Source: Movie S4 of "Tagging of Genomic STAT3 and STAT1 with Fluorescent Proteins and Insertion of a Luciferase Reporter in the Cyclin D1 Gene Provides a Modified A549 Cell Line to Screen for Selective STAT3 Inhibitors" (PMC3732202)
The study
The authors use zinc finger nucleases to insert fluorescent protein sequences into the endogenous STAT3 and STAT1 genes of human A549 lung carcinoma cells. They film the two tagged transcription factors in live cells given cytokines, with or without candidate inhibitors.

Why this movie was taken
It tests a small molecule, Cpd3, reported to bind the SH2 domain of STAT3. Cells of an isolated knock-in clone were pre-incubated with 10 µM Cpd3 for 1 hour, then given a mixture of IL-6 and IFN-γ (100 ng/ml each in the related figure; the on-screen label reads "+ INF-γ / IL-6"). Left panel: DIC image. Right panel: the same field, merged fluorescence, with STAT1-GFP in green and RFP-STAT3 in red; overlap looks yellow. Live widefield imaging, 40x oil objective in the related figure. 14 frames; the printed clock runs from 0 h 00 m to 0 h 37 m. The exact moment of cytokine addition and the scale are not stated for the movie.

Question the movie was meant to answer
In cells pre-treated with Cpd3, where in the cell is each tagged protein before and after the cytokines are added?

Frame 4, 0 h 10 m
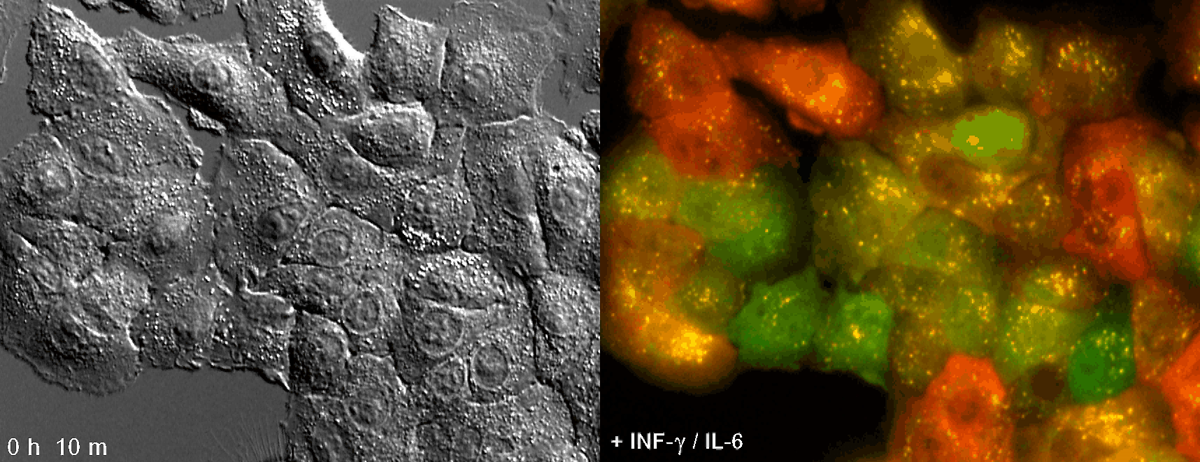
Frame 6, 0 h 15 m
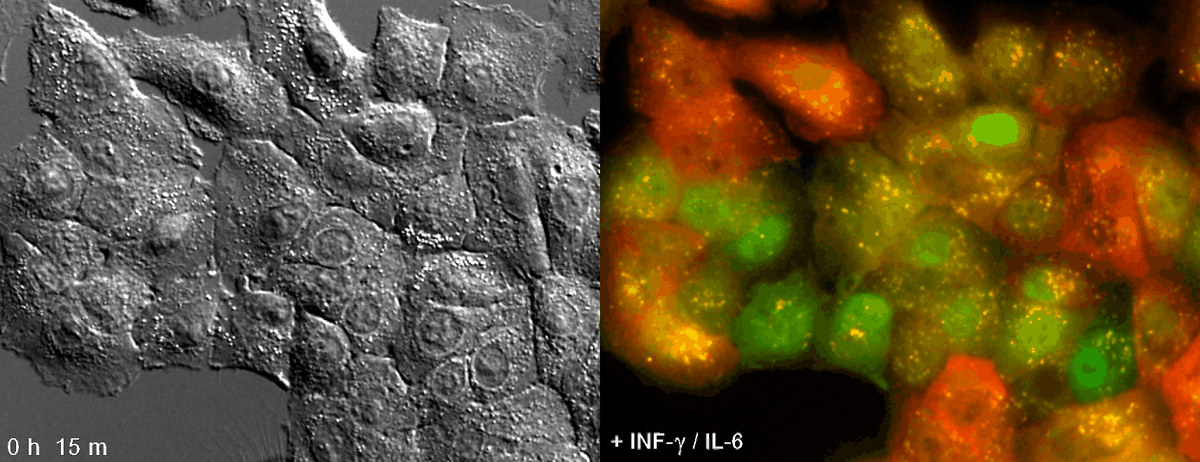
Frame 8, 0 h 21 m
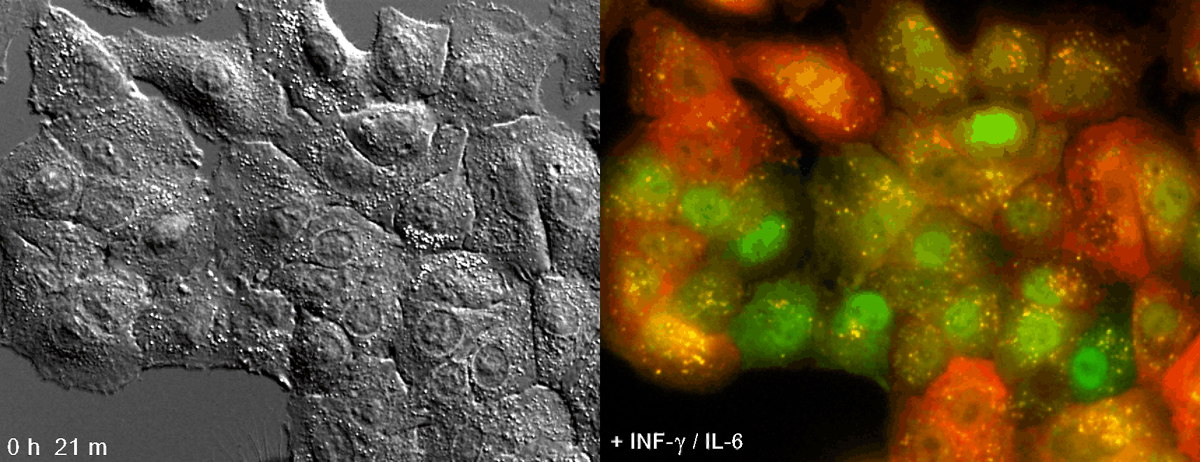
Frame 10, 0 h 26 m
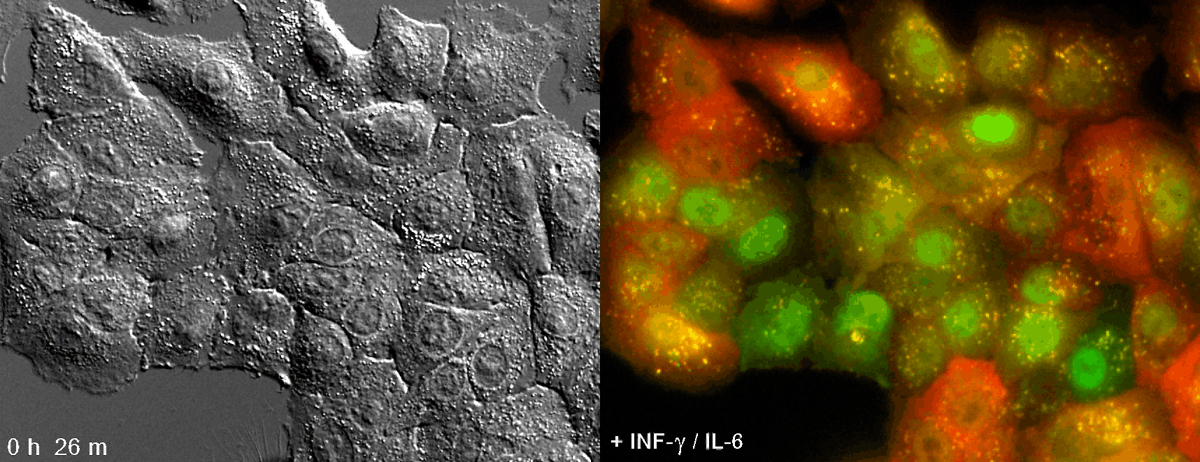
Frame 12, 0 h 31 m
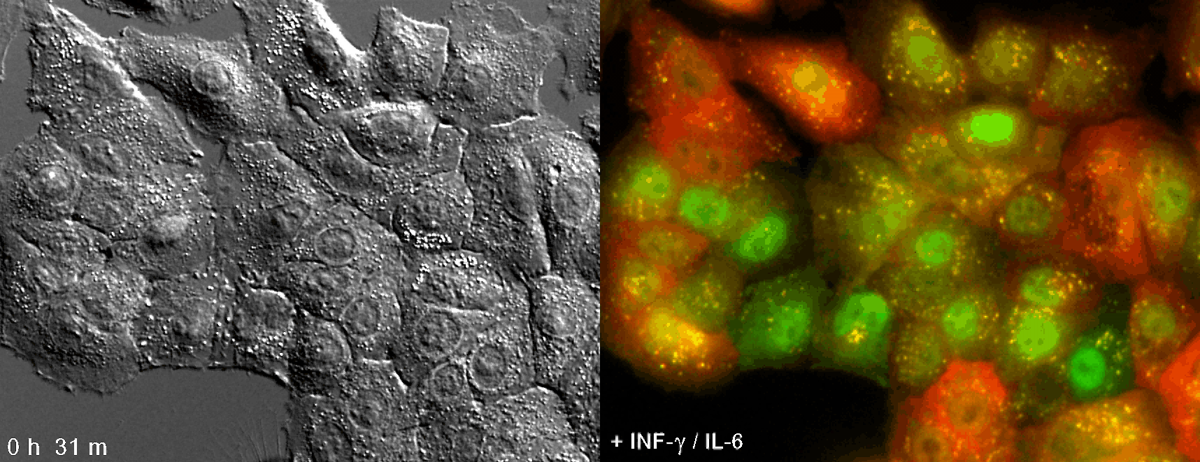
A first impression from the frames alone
STAT1 response lags in STAT3-rich cells even though STAT3 is blocked, so retained STAT3 may tether STAT1. Seen: STAT3-rich cells mostly reach only level or modest STAT1-GFP nuclear excess by 31-37 min, while STAT1-rich and many mixed cells have distinct nuclei by 12-18 min. The earlier notes offered competition from STAT3, but competition by activated STAT3 for docking sites or import should be relieved when Cpd3 stops STAT3. The notes report only a milder trend without Cpd3. Established: unphosphorylated STATs can form dimers through contacts that do not need SH2-phosphotyrosine binding, and STAT1-STAT3 heterodimers exist. Inference: Cpd3-held STAT3 might act as a cytoplasmic sink for STAT1, giving the inhibitor a STAT1 side effect that depends on STAT3 level. The elongated STAT3-rich cell, with a clear STAT1 nucleus from 18 min, is a counterexample. Low STAT1-GFP over background, or low IFN-γ receptor, could also explain the lag.

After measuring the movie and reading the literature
STAT3-rich cells admit STAT1 late; tether unproven
In one film of lung cancer cells given a STAT3 blocker, the six cells richest in STAT3 moved STAT1 into the nucleus about four minutes later than the typical cell, but 9 of the 27 other cells were just as late and the six also held little STAT1, so the film does not show that STAT3 holds STAT1 back.

The tests that would settle this, STAT3 knockdown with Cpd3 and IFN-γ alone with Cpd3, do not exist in this paper's movies. What follows is correlation in one field.

After IFN-γ, STAT1 should fill the nucleus. The first reader saw this happen late and weakly in STAT3-rich cells although Cpd3 keeps STAT3 out, and proposed that held STAT3 tethers STAT1.

The lateness is there; the weakness is mostly not attributable to STAT3. All six of the reddest cells reached half of their own STAT1 rise later than the median of the other 27 (16.2 v 11.6 min, p=0.003), but 9 of those 27 were equally late. The rise followed STAT1 level (rho 0.55), not STAT3 level (-0.12). Four of six red cells ended barely nuclear, against 4 of 27 others, yet the STAT3-richest cell ended the most nuclear of all 33. The shortfall relative to starting STAT1 was not significant and vanished with an assumed background in three of four settings; my regression did not independently show that background, and five of six red cells lay below the line.

Is STAT3 the cause? Red cells are also STAT1-poor, and in the full set STAT1 predicts timing at least as well (partial -0.47 v 0.35). In the 26 best-tracked cells the two are equal, and crossing time leans to STAT3. Against STAT1-matched cells the gap is about 3 min (p 0.05-0.08). Timing also drifts across the field, and the six lie in about four patches.

The best control is S2 before IL-6: STAT3 unactivated and cytoplasmic without drug. A simple tether should work there, yet the highest-ratio cells are not significantly late (15.4 v 14.6 min), though a weak trend with STAT3 exists (0.35, p=0.052). S1 shows no lag. Both share a smaller rise per starting STAT1 in STAT3-high cells (-0.58, -0.42), which needs no Cpd3 and fits ordinary competition. A tether acting only with Cpd3 is not excluded.

The paper calls STAT1 unimpaired; Fig 6B shows this field without remark. Untagged copies remain, so colour is not total protein. Latent STAT1:STAT3 dimers were not found in living cells and STAT3 did not retain STAT1. The nearest known result is competition by unphosphorylated STAT3 for KPNA1 in infected glia, a better mechanism than a tether if the lag is real.

Verdict: a modest timing correlation, confounded by low STAT1; tether not supported; cause untested.

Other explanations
1. Cpd3-held STAT3 tethers STAT1: about 5%. For: significant lag only with Cpd3. Against: in S2 before IL-6, STAT3 is equally unactivated, and the seven highest-R/G cells are not significantly late (15.4 v 14.6 min, p=0.48), although S2 timing trends with STAT3 (0.35, p=0.052); cell 2 ends the most nuclear of 33; latent STAT1:STAT3 dimers were not detected in living cells (PMC10200994); STAT3 overexpression did not retain STAT1 (PMC5079630).
2. STAT3 in either state competes for the IFN-γ receptor or importin, with or without Cpd3: about 25%. For: rise/STAT1 falls with STAT3 without Cpd3 (S1 rho -0.58, and -0.59 in 23 cells with clear starting nuclei; S2 -0.42; top seven STAT3 cells in S2 0.60 v 0.95, p=0.016). In S1, red moving into the nucleus would add false rise, so bleed-through does not easily explain it. Unphosphorylated STAT3 binds KPNA1 (PMC6801597). Against: no significant timing effect in S1 or S2; no STAT3 effect on absolute rise in S4 or S2 (rho -0.12, -0.03).
3. Cpd3 weakly hits STAT1: about 5%. Fig 6C p-STAT1 bands look slightly weaker with Cpd3 (by eye).
4. Patch, shape or local cytokine alone: about 5%.

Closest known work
Nearest: PMC6801597 (passages read): phosphorylated and unphosphorylated STAT3 bind KPNA1 and compete with pSTAT1; STAT3 knockdown relieves it. Same: STAT3 hinders STAT1 entry without needing its own phosphorylation. Differs: EV71-infected glia with degraded KPNA1, no inhibitor, no single-cell timing. Left as new: only a per-cell timing correlation with STAT3:STAT1 ratio under Cpd3, cause untested.
PMC11354559 (passages read): STAT3 impedes p-STAT1 nuclear entry in CVB3 infection via SOCS3; STAT3 inhibitors rescue it, the opposite of the tether idea.
PMC5079630 (passages read): unphosphorylated STAT2 keeps STAT1 out of the nucleus after IFN-γ; STAT3 overexpression did not redistribute STAT1.
PMC10200994 (passages read): no latent STAT1:STAT3 dimer in living cells; co-IP reports judged weak.
PMC3599299 (passages read): IFN-γ/IL-6 model with receptor competition and heterodimer sequestering; no Cpd3, no per-cell imaging.
PMC7480851, PMC3220678: abstracts in search only.

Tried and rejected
N/C 1.1 crossing time: depends on background, so support only (it favours STAT3 more than t50 does). Assumed floors 0, 15, 25, 30: deficit gone in three of four disc/ring settings, reduced in the fourth (0.89 v 1.14 at 25). Estimating the floor by regression failed (negative intercepts). Disc/ring variants: lag stable. Excluding seven hard-to-track nuclei: t50 v R/G 0.53. S1 with Hoechst-mask nuclei (n=30, 23 clear): no lag. S3 end points only: gain changes and moving cells prevent timing. Saturation and bleaching: not the cause.

